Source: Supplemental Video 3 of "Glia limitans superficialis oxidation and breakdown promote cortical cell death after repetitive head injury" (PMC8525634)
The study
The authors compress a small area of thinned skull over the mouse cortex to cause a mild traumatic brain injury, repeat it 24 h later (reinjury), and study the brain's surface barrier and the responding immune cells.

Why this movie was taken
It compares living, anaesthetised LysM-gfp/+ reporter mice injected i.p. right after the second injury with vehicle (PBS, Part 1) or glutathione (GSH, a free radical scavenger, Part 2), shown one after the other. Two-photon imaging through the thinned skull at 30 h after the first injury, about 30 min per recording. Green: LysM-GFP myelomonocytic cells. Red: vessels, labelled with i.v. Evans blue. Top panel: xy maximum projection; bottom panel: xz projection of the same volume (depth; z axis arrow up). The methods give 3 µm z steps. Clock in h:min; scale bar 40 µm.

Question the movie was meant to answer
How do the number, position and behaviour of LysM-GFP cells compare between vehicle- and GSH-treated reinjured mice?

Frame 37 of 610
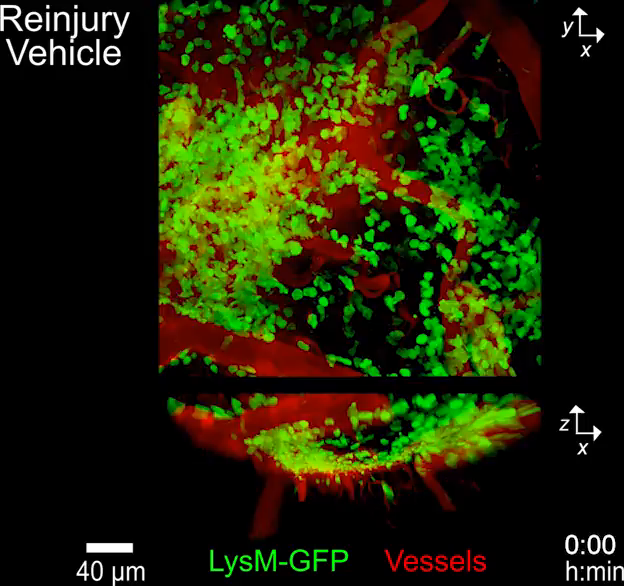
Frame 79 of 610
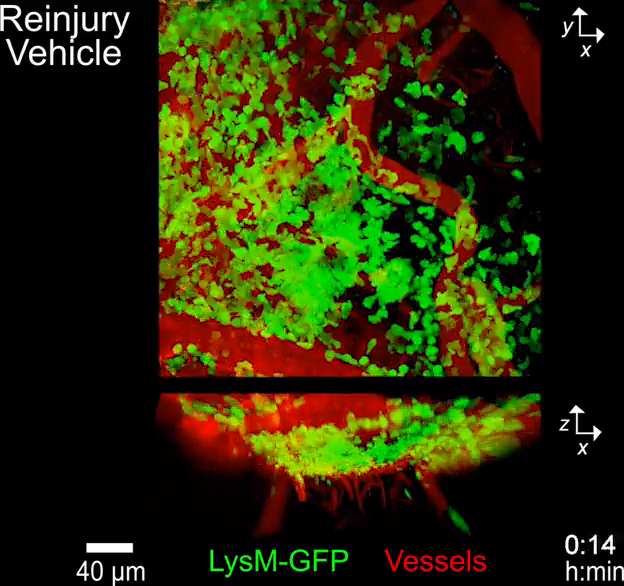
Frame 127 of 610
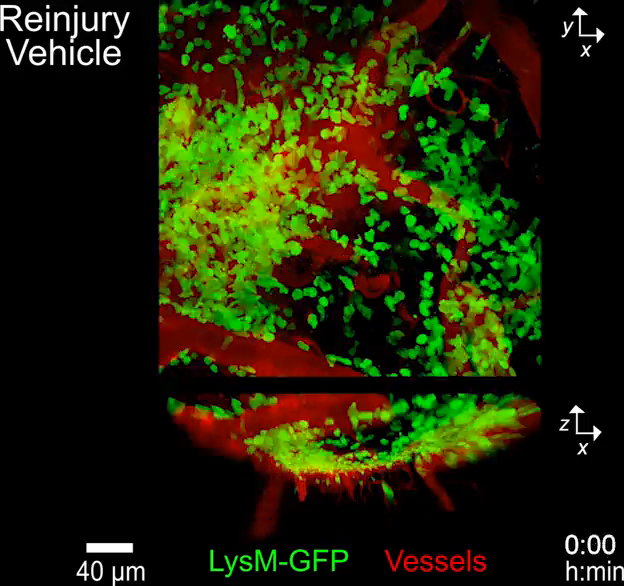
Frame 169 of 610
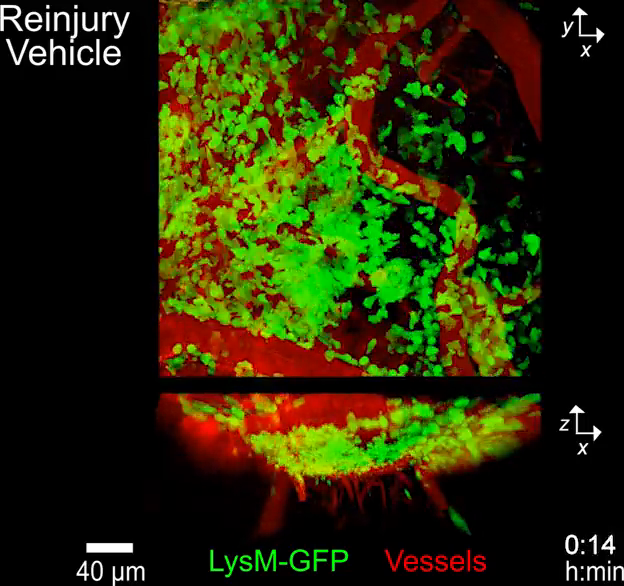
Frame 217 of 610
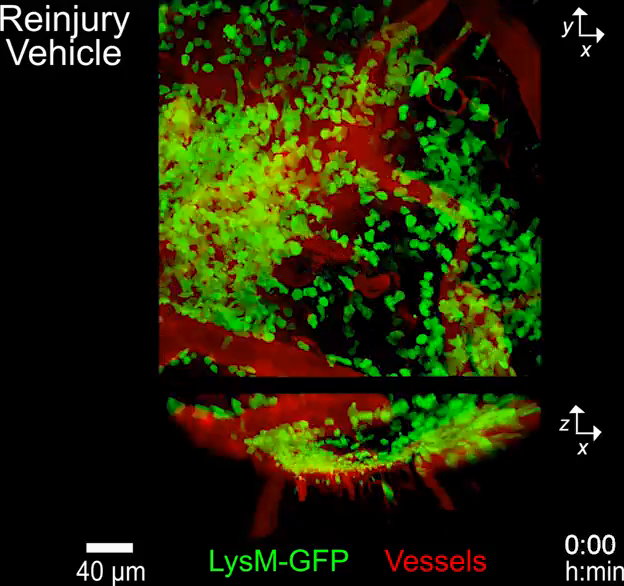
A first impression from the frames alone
Satellite swarm forms over a hook-shaped microvessel where one GFP cell already sat. Seen: the bare hook-shaped segment lies in the gap at 0:00. At 0:04 a single bright cell overlaps it in both GFP and Evans blue (frames 53, 231). The satellite cluster gathers at or beside the same place by 0:10 (frames 69, 247) and covers it at 0:14 (79, 169). By 0:28 the cells have separated and the hook shows again (215, 303). Established: swarms in other tissues often begin with one or a few pioneer cells at a damaged site. Inference: this microvessel, or the cell on it, may be the focus, for example as a leak point, an occluded vessel or a dying perivascular cell. The notes described the satellite but gave it no anatomical trigger. Only one site is available, and projection may align objects at different depths.

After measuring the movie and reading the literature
Immune-cell cluster near vessel bend; trigger not shown
In one injured mouse brain surface, a small crowd of immune cells gathers and scatters within half an hour next to a short bent vessel, but the one cell seen on the vessel beforehand is gone from it by the time the crowd forms, and whether the vessel attracts the crowd could not be tested.

The tests that would show a vessel trigger (shared depth, directed tracks, flow or leak tracer, death marker, more sites) cannot be run on these projections. What follows concerns one cluster in one mouse.

After a second mild injury, the vehicle-treated mouse's meninges are packed with LysM-GFP cells. A short-lived cluster forms in the sparse gap beside the curving vessel. Local fill rises from 0.03 to 0.95 at 14 min and is 0.11 at 28 min, and the change is too smooth for frame noise. It overlaps a hook-shaped Evans blue segment, whose cover goes from 0 to 0.73 at 18 min and back to 0. To this extent the first reader was right. The later frames cited are loop replays.

The starting event is not as described. The hook's right end, occupied at 4 min, is empty at 2 of 2 time points before the cluster arrives at 10 min, at 5 of 5 thresholds. An object is found progressively further along at 6 and 8 min. In the depth panel a bright cell climbs through superficial cortex with matching leftward steps. I infer, at about 55%, that this is the same cell, seen through the hook by projection. Registration near this row is weak, and five other point triples also fit. A passing cell is unremarkable: a quarter of gap positions hold one during 0-6 min.

Whether the hook matters is open. The first arc lies mostly to its right, and the hook body is covered late. Against my reading, the hook's right end and tip fill as early as the rest of the arc, and the later centroid lies close by. The peak is 2-5 um from the hook edge; 10% of random gap points lie within 2.7 um and 25% within 12.3 um, and the landmark was chosen afterwards. Cells beside the hook at (394,296) are there at all 15 time points at the standard threshold and could be the nucleus instead. Part of the hook's disappearance and return coincides with a 2-4 px tissue displacement. I withdraw other transient foci as support: their count is below a time-shuffled count.

No comparable focus was found in 4 of 4 other LysM parts. Spike-ins were recovered in 40/40, 40/40 and 33/40 trials, but only 16/40 in IgG reinjury, so absence there is inconclusive.

The paper counts cells and, in the passages and figures read, does not describe LysM clustering. Swarming at pioneer cells or necrotic tissue is established. What remains is one brief swarm-like cluster of a known kind, without a demonstrated trigger.

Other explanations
1. Hook vessel as focus (leak, occlusion or dying perivascular cell), about 15%.
For: end and tip are filled at cluster onset; the peak overlaps the hook at 12-20 min; its filling is irregular and the right limb becomes visible from about 18 min.
Against: the body is covered late, no clear local dye plume (the growing red haze is below it, y320-360), depth unknown.

2. The 4-min cell as pioneer, about 5%.
For: 4-12 um from later centroids.
Against: position vacated at 2 of 2 time points. A pioneer that left a signal behind is not excluded.

3. The cells at (394,296) as nucleus, about 20%, compatible with the best explanation.
For: occupied at 15 of 15 time points; only 13 of 525 gap disks are as persistent; cells appear to add there by eye.
Against: weaker at the highest threshold; identity cannot be followed; the centroid is 14-15 um away; the nearby bead-like row of static cells is persistent too.

4. Spill-over from the main patch or general cell flux, about 30%, compatible. The main patch peaks at the same time (fill 1.00 at 14 min).

5. Projection or focus artefact for the whole cluster, under 5%: it also appears in xz, where sub-surface vessels are vertically stable.

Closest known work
Nearest opened: PMC8298094, zebrafish tissue injury, swarms develop around an individual pioneer neutrophil; it also summarises the mouse phases of scouting, amplification, stabilisation and resolution. Same: fast local clustering after injury, then resolution. Different: there the pioneer is followed within the swarm; here the candidate's position is empty before clustering.
PMC7372224 (opened): zebrafish clusters fuelled by contact with necrotic tissue and Cx43/ATP calcium signals. Same: clusters at damaged tissue. Different: death and calcium were imaged there, not here.
PMC3879961 (Lammermann 2013) and PMC3930079: not available; the first known only through citations.
PMC9190083: listing only.
Three brain or meninges searches showed no meningeal microvessel-centred swarm after mTBI, judged from titles and openings.
What is left as new: one descriptive example of a brief LysM-GFP cluster in reinjured meninges.

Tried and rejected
Three loops as repeats: they are replays.
Focus drift as cause of the cluster: xz vessels stable to 0.2 px vertically.
Other transient foci in the vehicle field as evidence: withdrawn, because the detector's 9 is below its time-shuffled count (mean 25.8, range 20-34). A shuffle also breaks smooth motion, so it inflates the null, but the count still cannot be used as evidence.
Whole-field xz-xy registration: no usable peak. Band-wise matching gave about +20 px at the front edge, clear by eye, and about -6 to -10 px near the hook, weak.
Automatic peak in the gap before 12 min: sits at the border of the search box, not used for onset.
Tracking toward the hook: not attempted in the dense projection at 2-min intervals.

